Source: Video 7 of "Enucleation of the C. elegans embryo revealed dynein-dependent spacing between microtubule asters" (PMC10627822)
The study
The authors make C. elegans embryos without chromosomes by mating emb-27 mutant males (sperm lacking chromosomes) with klp-18 (RNAi) hermaphrodites (oocytes that can lose theirs to the polar body). They film how centrosomes are positioned without nuclei or spindles, and knock down candidate genes.

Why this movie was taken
It is one of the knockdowns. The enucleated embryo was also treated with RNAi against dhc-1, the heavy chain of cytoplasmic dynein. Centrosomes (γ-tubulin), chromosomes (histone H2B) and cell membranes (PH domain) all carry GFP, so all appear in the same grey channel; polar bodies can also give chromosome signal. Single panel, spinning-disk confocal z-maximum projection, one frame per minute, covering the period matching the two-cell stage of normal embryos. Time 0 is when two discrete spots of the representative sister centrosome pair were first detected; yellow arrows mark that pair in the first five frames. The printed clock runs from 00:00 to 00:35 (h:min). Scale bar 10 µm.

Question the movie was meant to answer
How do the centrosomes behave over time in an enucleated embryo when dynein is depleted?

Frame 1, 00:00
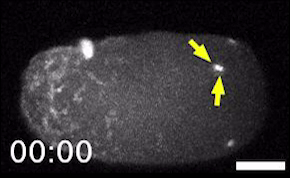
This embryo tests how centrosomes find their places without nuclei or spindles. In a normal C. elegans embryo, sperm-derived centrioles duplicate and recruit γ-tubulin, which nucleates microtubule asters. Dynein, a minus-end-directed motor, then pulls on those microtubules from the cortex, the nuclear envelope and cytoplasmic organelles, helping sister centrosomes to separate and to centre. Here the chromosomes are removed and dynein's heavy chain is depleted, so the movie asks what movement remains without most of that pulling.

The embryo is at a time equivalent to the two-cell stage, yet no membrane divides its roughly 50 µm length, so the earlier division probably failed to partition it. The arrowed sister centrosomes have just become resolvable, about 1 µm apart, near one end. That end is probably posterior, where sperm usually enters, because the bright body at the opposite end is probably a polar body carrying H2B. A second spot near the cortex at the same end may be another centrosome or unresolved pair; a fainter cortical spot is harder to assign. No nucleus or chromosome mass is evident inside. The patchy, branching signal at the presumed anterior is probably PH-labelled membrane, though the shared GFP channel prevents certainty.

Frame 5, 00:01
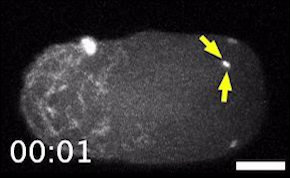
The sister centrosomes travel together rather than apart: the pair shifts about 1.5-2 µm toward the presumed posterior cortex in one minute, while its members stay roughly 1 µm apart and keep nearly the same tilt. Whatever moves them therefore acts on the pair as a unit. Residual dynein pulling on their shared asters is possible, since RNAi rarely removes all protein, but so is cytoplasmic flow carrying them passively. The embryo's posterior outline and the upper cortical spot barely move, so drift of the whole embryo is not the explanation.

The anterior end is remodelling at the same time. The probable membrane network has rearranged and reaches further toward mid-embryo, and the surface beside the polar body now dips slightly. This suggests actomyosin-driven cortical contractility, which could stir the cytoplasm, though one minute cannot link it to the centrosome movement. The lower cortical spot looks slightly elongated, perhaps a second pair beginning to resolve.

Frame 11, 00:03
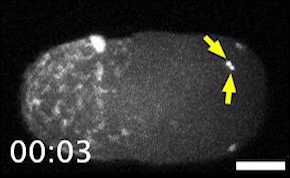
The sister centrosomes have begun to part, but very slowly: their γ-tubulin spots go from about 0.8 to 1.2 µm apart over two minutes, along nearly the same axis. Residual dynein could supply this weak separation, as could kinesins or cortical flow. The pair also shifts slightly under 1 µm toward the posterior, slower than in the previous minute.

That shift need not be active transport. The polar body and the cortical spot nearer the pair each slide 1-2 µm posteriorly along the same side, while the opposite spot moves less and slightly the other way. The cortex, or the whole embryo, is probably turning a little inside its eggshell and may carry the pair with it.

The anterior PH signal sharpens into brighter patches with a fairly distinct posterior limit. In other zygotes, PIP2-binding PH probes mark dynamic anterior surface structures, so this is probably polarized plasma membrane rather than an internal network. No furrow partitions the embryo.

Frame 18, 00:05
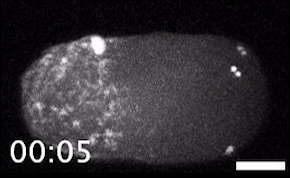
The sister centrosomes keep separating slowly, and a second pair is now doing the same. The arrowed γ-tubulin spots widen from about 1.2 to 1.4 µm, while the fainter cortical focus nearby splits into two spots about 1.3 µm apart. That focus, hard to assign earlier, is therefore probably another pair of sister centrosomes. Similar timing is expected if both share one undivided cytoplasm and its cell-cycle signals. The focus across the embryo has not clearly resolved.

Separation of about 0.1 µm per minute is far slower than whole-pair movement. The arrowed pair pauses for a minute, then moves about 1.5 µm posteriorly and inward. The two cortical foci move in opposite directions, then both reverse, so the posterior cortex or cytoplasm is probably rocking. The polar body moves much less, which weakens the idea of whole-embryo turning. Passive carriage fits this, though residual dynein remains possible.

The anterior PH patches rearrange but stay anterior, and no furrow forms.

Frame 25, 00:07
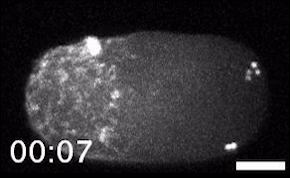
The γ-tubulin pairs are now moving independently over several micrometres, while sisters within each pair stay close. The arrowed pair runs about 4 µm toward the posterior cortex in two minutes, yet its spots widen only from about 1.4 to 1.7 µm. The fainter pair, followed by brightness, sweeps about 5 µm along the posterior side past it, faster in the second minute, and stays about 1.2-1.4 µm apart. These different paths weaken the single rocking movement suggested earlier. Local streaming at different depths, or residual dynein pulling on individual asters, could explain them; crossing in projection does not show contact.

The focus across the embryo brightens and becomes two-lobed, about 1.4 µm apart, so it is probably a third sister pair. One sperm's two centrioles should have given two pairs by this stage, so the extra pair may come from abnormal sperm or a second sperm. Another enucleated embryo from this study, with dynein intact, also carries about eight foci, so surplus centrosomes are not a product of dynein depletion.

Anteriorly, the surface rounds up and pulls back about 1 µm, and the dip near the polar body deepens, consistent with continuing cortical contractility. PH patches remain anterior, and no furrow crosses the embryo.

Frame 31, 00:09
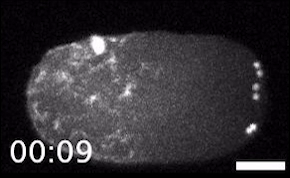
The γ-tubulin pairs are gathering along the cortex of the posterior pole instead of dispersing into the cytoplasm, as might be expected if too little dynein remains to centre their asters. The third pair travels most, about 5 µm around the cortex toward the pole, while the fainter pair moves about 3.5 µm away from the nearly stationary arrowed pair. Both slow in the second minute. The two moving pairs approach each other from opposite sides, roughly halving their gap, so a simple rotation of the embryo cannot explain this. Local flow converging near the pole is plausible, as is residual cortical pulling.

Sister separation follows its own course. The fainter pair widens from about 1.2 to 2.1 µm, overtaking the arrowed pair at about 1.9 µm, while the third stays near 1.3 µm. Whole-pair travel therefore does not set sister spacing.

Anterior PH patches become fewer and coarser, and some extend 2-3 µm farther posteriorly, suggesting continued cortical remodelling. No furrow forms.

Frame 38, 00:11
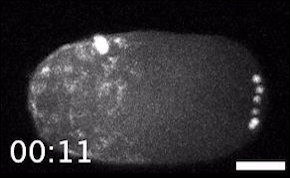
The γ-tubulin pairs crowd into a single row at the posterior pole, so their asters are still failing to move inward, as expected if centring depends on dynein. The arrowed and fainter pairs slide about 3 µm along the cortex side by side, faster in the first minute, with the distance between them almost unchanged. The third pair waits, then moves about 1 µm to meet them, halving the gap to the fainter pair to under 4 µm. The shared slide suggests a common flow or mechanical linkage between neighbouring asters; residual cortical pulling remains possible.

Sisters in the two travelling pairs part to about 2.5 µm, now slightly farther than the nearest centrosomes of the neighbouring pairs. The third pair's sisters stay within about 1.2-1.5 µm, so separation remains unequal despite the shared cytoplasm.

Anteriorly, the PH patches rearrange but cover about as much of the surface as before, and the anterior end keeps drawing back slightly, so the cortex there is still active. No furrow forms.

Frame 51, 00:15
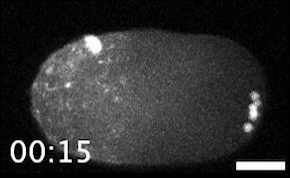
The centrosomes pack into a tighter cluster at the posterior cortex, so lengthening time has still not brought centring, as expected if dynein supplies the inward pull. The occupied stretch shortens from nearly 10 to about 7 µm, almost entirely because the far end of the row moves about 3.4 µm toward the former third pair, quickly for two minutes and then more slowly. The polar body slides about 1.6 µm anteriorly, opposite to the direction that turning of the whole embryo would predict, so converging flow or links between overlapping asters are likelier.

Sister separation is not steadily progressive: the pair at the moving end closes from about 2.5 to 1.8 µm, passing through 1.6 µm, though tilt in projection could contribute. The other γ-tubulin spots merge, then one stands apart by roughly 3 µm; it may be a third-pair sister, but identities are now uncertain.

Anterior PH patches thin to puncta, while one thin strand persists with a bright tip. In other zygotes such PH-labelled structures are mostly filopodia that decline as the cell cycle advances [PMC6679585], so the loss may follow the cycle here too. No furrow forms.

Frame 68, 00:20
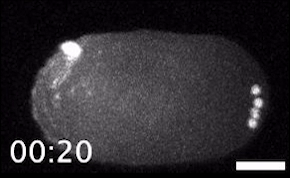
The centrosomes spread into an evenly spaced row but stay against the posterior cortex, so five more minutes still bring no centring with dynein depleted. The row tightens to about 5.5 µm by 00:17, then lengthens steadily to about 7 µm, so the packing noted at 00:15 was temporary. Four γ-tubulin foci are now distinct, 2-2.7 µm apart; if all three pairs persist, others must overlap in projection. Such spacing could reflect asters pushing against one another or plus-end-directed motors sliding their overlapping microtubules apart, though microtubules are not labelled.

The polar body slides about 4.5 µm anteriorly, faster after 00:17, while the row stays at its pole, so the two ends move independently. Scattered PH puncta fade as two near-parallel strands, about 7 µm long, appear beside the polar body from 00:18-00:19. These are probably the edges of a membrane fold, perhaps formed as local cortical contraction draws the polar body along. The fold could be an early, misplaced furrow, but it does not divide the embryo.

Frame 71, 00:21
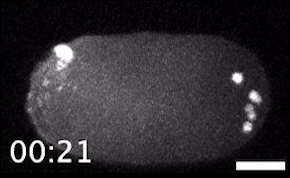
One centrosome breaks away from the posterior row, so the steady lengthening noted earlier gives way to a sudden spread. If identity holds, the γ-tubulin focus at one end of the row moves almost 5 µm in a minute, inward and away from its neighbours, while most others shift only about 1-2 µm. The row stretches from about 7 to nearly 11 µm. Aster-aster repulsion, plus-end-directed sliding or a burst of residual dynein pulling could drive this; one displacement is not centring. The foci behind it now appear partly double, giving six, which supports the idea that overlap had hidden members of three pairs.

The anterior fold collapses at the same time: its two PH-labelled strands disappear, leaving a short tuft beside the polar body and scattered puncta, while the anterior end bulges outward by about 1 µm, reversing its gradual retreat. Cortical tension may have relaxed locally, so any misplaced furrow was transient. Whether cell-cycle change links the two events is unknown.

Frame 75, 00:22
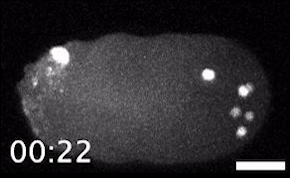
The centrosomes now disperse inward from the posterior cortex, extending the breakaway into a second minute. The leading γ-tubulin focus travels about 6 µm toward mid-embryo, faster than before, and lies roughly 12-13 µm from the pole. Most others shift only 1.5-3 µm inward. The pole outline stays put, so the embryo has not simply shifted. Dynein depletion has therefore not abolished large centrosome movements, though their unevenness argues against uniform drift. Flow, aster repulsion, plus-end-directed sliding or residual dynein remain possible.

The six foci of three sister pairs now stand apart more clearly. Their summed γ-tubulin signal is far above that in the early minutes, as expected of centrosomes that have matured for mitosis. The middle two part from about 1.5 to 3 µm, mainly because one moves inward.

The embryo surface becomes wavy on both long sides while the anterior end pushes out another 1.5 µm, with a small bleb-like bump. Cortical contractility is thus probably rising across the embryo, which simple relaxation would not explain. It could drive streaming that carries centrosomes, perhaps during a cell-cycle transition. Anterior PH patches are at their sparsest so far. The indentations remain shallow; no furrow divides the embryo.

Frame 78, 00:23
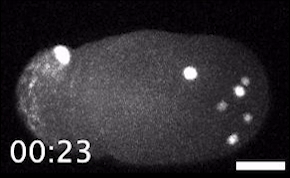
The centrosomes keep dispersing, now spreading apart from their neighbours as well as moving inward. The leading γ-tubulin focus slows from about 6 to under 4 µm in the minute, reaching roughly 16 µm from the posterior pole. Another advances about 3 µm, leaving its neighbour almost stationary and doubling their gap to nearly 6 µm. The focus farthest along the opposite side moves about 2.4 µm inward and sideways, and the close pair opens from about 1.6 to 2.3 µm. Such divergence favours aster-aster repulsion or plus-end-directed sliding over one uniform flow, but residual dynein or local streaming remains possible.

The cortex reorganizes too: its waves resolve into a smoother, rounded anterior end, with a deeper dip beside the polar body and a notch on the opposite side. Contractility is probably focusing into an oblique constriction, away from the centrosomes. In other C. elegans embryos, asters can suppress nearby cortical contractility. One proposed route, dynein-borne removal of cortical myosin [PMC7401816], should be weak here; another, centrosomal Aurora A lowering cortical ECT-2, persists and even strengthens when dhc-1 is depleted [PMC9799973]. This may be an attempted furrow linked to mitotic exit, but it does not cross the embryo.

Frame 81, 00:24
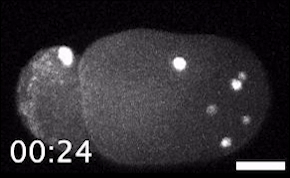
The embryo now pinches off an anterior lobe, so the constriction near the polar body has become a furrow-like ingression. A curved membrane boundary runs across the embryo about 13 µm from the anterior end, joining the deepened notch beside the polar body to the opposite side. In projection, this could still be a deep fold, so complete separation is unproven. All six visible centrosomes lie posterior to it, the nearest about 20 µm away. Actomyosin probably constricts the cortex farthest from the asters, without a chromosome-bearing spindle. In other embryos, posteriorly held asters likewise raise anterior contractility and produce an ectopic anterior furrow [PMC9799973]. PH patches also spread again over the anterior surface; in zygotes such filopodia return at cytokinesis onset [PMC6679585], so this is probably a mitotic-exit cortex.

The centrosomes keep dispersing more slowly. The leading γ-tubulin focus moves about 3 µm anteriorly and toward the polar-body side, away from the long axis, so this is not simple centring. Others move roughly 0.5-2.3 µm, and foci on opposite sides diverge laterally. One neighbouring gap widens to about 7 µm, while the close pair stays near 2.2-2.5 µm. Aster repulsion or plus-end-directed sliding fits, but furrow-driven flow or residual dynein could contribute.

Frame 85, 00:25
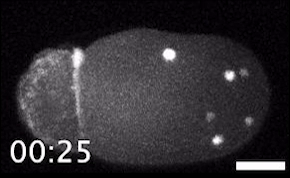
The embryo now seals its constriction into what looks like a partition, separating a small anterior lobe from the cytoplasm that holds every visible centrosome. The curved boundary straightens into a sharp PH-labelled line about 12 µm from the anterior end, as expected when two plasma membranes press flat against each other. The polar body slides about 2.3 µm into the notch, where the neighbouring surfaces close. The line fades toward the opposite side, so complete cytokinesis remains unproven. If it is complete, the lobe is a cytoplast without visible centrosomes.

The six centrosomes keep separating, increasingly as two groups. The leading γ-tubulin focus moves almost 3 µm anteriorly and toward the polar-body side, and the bright one behind it follows by about 2.3 µm, parting from its faint neighbour (2.1 to 3 µm). The nearest foci of the two groups move from about 7 to 9 µm apart, yet two within the opposite group approach, from 7 to 5 µm. Repulsion alone is therefore insufficient; local flow or residual dynein probably contributes.

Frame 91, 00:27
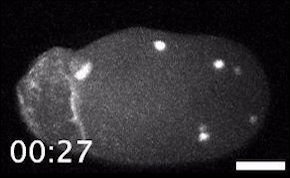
The six centrosomes keep sorting into two groups on opposite sides of the large compartment, so continued movement brings dispersal rather than centring. The leading γ-tubulin focus and the bright one behind it move about 2.5-3 µm anteriorly and toward the polar-body side, faster in the second minute. The leader ends only about 3 µm from the cortex in projection. The groups' nearest foci part from about 9 to 13 µm, yet two opposite foci draw together from 5 to 1.8 µm while their third neighbour lags at the posterior end. Aster repulsion may separate the groups, but this approach needs another influence, such as local flow, residual dynein or depth overlap.

The leader and the fainter posterior foci are losing γ-tubulin: the leader has shrunk by about a third since 00:25, and the faint foci have dropped to less than half of their brightness at 00:22. Pericentriolar material normally disassembles at mitotic exit, so this loss alongside a furrow is probably that transition; depth changes would hardly dim so many foci together.

The partition persists but bows and loses its sharp edge near the notch, while the anterior lobe becomes angular, so cortical tension is still acting. The polar body tilts and shifts about 3 µm inward, probably drawn along by the fold; actual entry into the cytoplasm is unproven.

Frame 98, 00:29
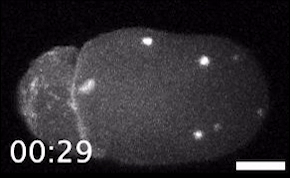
The embryo sharpens its partition from the notch inward, and the anterior lobe rounds up, suggesting that cortical tension now acts separately on two surfaces. PH-labelled membrane meets the deepened notch, which supports near-complete cleavage, although closure at all depths remains unproven. The presumed polar body moves another 3 µm inward while the adjoining membrane shifts much less, weakening the idea that the fold simply drags it. Its H2B signal dims and becomes diffuse; engulfment, chromatin decondensation or changing depth could explain this.

The six centrosomes continue dispersing without converging on the centre. The three brighter γ-tubulin foci move 1-3 µm anteriorly, while two faint ones move 2-3 µm posteriorly and the third moves about 2.7 µm toward the polar-body-side cortex. The close opposite foci part from about 1.9 to 4.3 µm, mostly in the second minute, so their earlier approach was transient. Aster repulsion or plus-end-directed sliding fits this reversal, though residual dynein or streaming remains possible. The bright-faint difference may reflect unequal pericentriolar material or depth.

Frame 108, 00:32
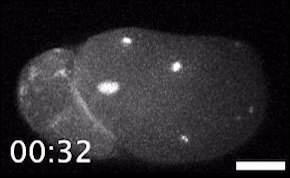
The embryo tilts and extends its partition while the bright centrosomes continue anteriorly. The partition's end opposite the notch swings about 6 µm posteriorly. A small rounded membrane protrusion forms there by 00:31, then becomes indistinguishable from the lobe. Indentations now flank the partition on both sides, strengthening the case for near-complete cleavage. A short new PH strand in the lobe suggests further folding.

The three bright γ-tubulin foci move about 3-6 µm anteriorly, while two faint ones near the posterior pole close from about 9 to 3 µm, so neither uniform repulsion nor one flow suffices. γ-tubulin loss continues, and the bright focus on the side opposite the polar body, now nearly halved, resolves into two lobes about 0.8 µm apart. This fits centriole separation as the surrounding material disassembles.

The H2B body advances another 4.5 µm inward and brightens strongly. It looks larger as well as brighter, so a change of depth or orientation explains this better than recondensation, and neither its fading nor its recovery says much about chromatin state. It is probably inside or overlying the large compartment, so the embryo may not be free of chromatin. It nears the bright centrosomes, but capture by their microtubules is only a guess.

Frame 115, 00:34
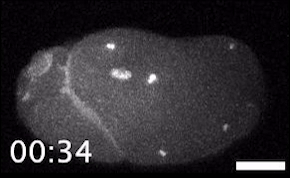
Two bright centrosomes and the H2B mass are converging, which strengthens, without proving, the idea of microtubule interaction. The inner bright γ-tubulin focus moves 5.6 µm anteriorly while the mass moves 3.8 µm posteriorly and toward the polar-body side, cutting their gap from about 14.5 to 6 µm. The other bright focus on that side also nears it. Their opposed movements exclude one uniform flow; residual dynein, chromokinesins or depth-dependent streaming could contribute. The mass loses roughly 40% of its signal, narrows and looks granular, perhaps as it changes depth or its chromatin loosens. All three bright foci now look two-lobed, consistent with centriole separation.

The third bright focus moves about 5 µm obliquely to the opposite cortex, so centring still fails. Two posterior foci brighten slightly, by recruiting γ-tubulin or changing depth; the sixth is barely detectable.

The anterior lobe broadens against its partition, and both flanking notches become shallower, suggesting that contractility is easing there. By 00:34 a smooth oval about 5 µm long, partly rimmed by brighter signal, stands out at the lobe surface near the polar-body-side notch. It is probably PH-labelled membrane, perhaps a bleb or polar-body membrane left behind. A new shallow dip on the polar-body side toward the posterior may be another furrow attempt.

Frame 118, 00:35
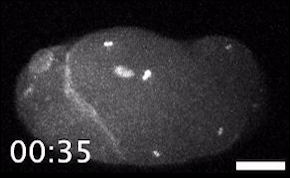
The centrosomes are splitting again: all five clear γ-tubulin foci are now small and two-lobed, with lobes about 1 µm apart, like the arrowed sisters when they first became resolvable. After losing most of their γ-tubulin, they have probably separated their centrioles and begun another centrosome cycle, without a nucleus and with dynein depleted.

The inner centrosome and H2B mass keep approaching, but more slowly: the focus moves about 1.3 µm anteriorly and the mass about 0.8 µm the other way, narrowing their gap from about 6.2 to 4.7 µm. The mass turns about 10° but still points roughly toward this focus, as it already did; microtubule attachment might hold it so, though chance is possible. The other bright focus on that side no longer nears the mass, so any interaction is probably with one centrosome.

The shallow posterior dip sharpens into a notch, supporting a second furrow attempt. It lies between anterior and posterior centrosome groups, where asters often specify furrows in other embryos, unlike the first constriction, which formed away from all of them. The older partition and the rimmed oval in the anterior lobe persist.

The movie ends with five clear foci scattered, three near the cortex. Dynein depletion thus leaves long-range movement and dispersal, without stable centring.

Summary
Centrosomes nucleate microtubule asters. Dynein normally pulls on these asters, moving centrosomes apart and away from the cortex. With dynein depleted, the arrowed sisters, about 1 µm apart at 00:00, separated slowly while travelling together, reaching about 1.5 µm by 00:05 and 2.5 µm by 00:11. By 00:09 three probable sister pairs lay along the presumed posterior cortex. They stayed there until about 00:20, with neighbouring foci only about 2-2.7 µm apart. From 00:21 one centrosome broke away, and by 00:22 most moved inward; by 00:27 six foci were scattered through the large compartment, some over 10 µm apart.

The foci gained γ-tubulin until about 00:22-00:23 and then lost most of it, and by 00:35 all five clear foci were two-lobed, as if starting a new sister cycle. The cortex changed in step: anterior PH patches faded until 00:22 and then returned, the surface became wavy at 00:22, and from 00:24 a PH-labelled boundary set off an anterior lobe without visible centrosomes, though complete cleavage was unproven. An H2B body then moved inward, and by 00:35 it lay about 4.7 µm from one centrosome, while a second notch formed between anterior and posterior centrosomes.

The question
With dynein depleted, sister centrosomes separate little and the whole set stays crowded at the posterior cortex for about 20 minutes (00:00-00:20; see 00:09). They then disperse over long distances without settling centrally (00:21-00:35; see 00:27 and 00:35). Spacing and inward movement are therefore delayed rather than abolished. In the study's enucleated embryo with dynein intact (Video 4), the marked sisters are already about 7 µm apart at 00:05, and about eight foci are spread through the embryo by 00:12.

The movie answers the descriptive question clearly, but dynein's role only partly. It shows one embryo, compared here with single companion movies and without a measure of knockdown. Microtubules and flow are unlabelled, so late movement could reflect residual dynein, aster repulsion, other motors or cortical streaming. Sister identities become uncertain after 00:15, and the H2B mass questions complete enucleation.

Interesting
First, dispersal begins as γ-tubulin peaks and just before the surface waves, constriction and γ-tubulin loss. Pericentriolar material normally disassembles at mitotic exit [PMC5829501], so one cell-cycle transition probably links these changes; it might trigger dispersal directly, or through contractility-driven streaming. The timing is clear but the cause is not. Tracking yolk granules would reveal flow, and acutely inhibiting myosin would test whether dispersal needs contraction.

Second, the first constriction forms far from every visible centrosome, while the later notch lies between centrosome groups. Posteriorly held asters can produce an ectopic anterior furrow by lowering cortical ECT-2 near them, an asymmetry that grows when dhc-1 is depleted [PMC9799973]; dynein-borne removal of myosin [PMC7401816] is a less likely route here. I am moderately confident of the positions, less of the mechanism. Imaging ECT-2 or myosin with microtubules, then ablating centrosomes, would test it.

Third, the presumed polar-body chromatin appears to move inward and approach a centrosome. It could be re-entering the embryo, or be retained oocyte chromatin, and microtubules might capture it. Its brightness swings about twofold, and it grew as it brightened, so depth may be changing. Approach in projection is clear; entry and capture are uncertain. Separately coloured H2B, membrane and tubulin markers, examined in z-slices, would decide.

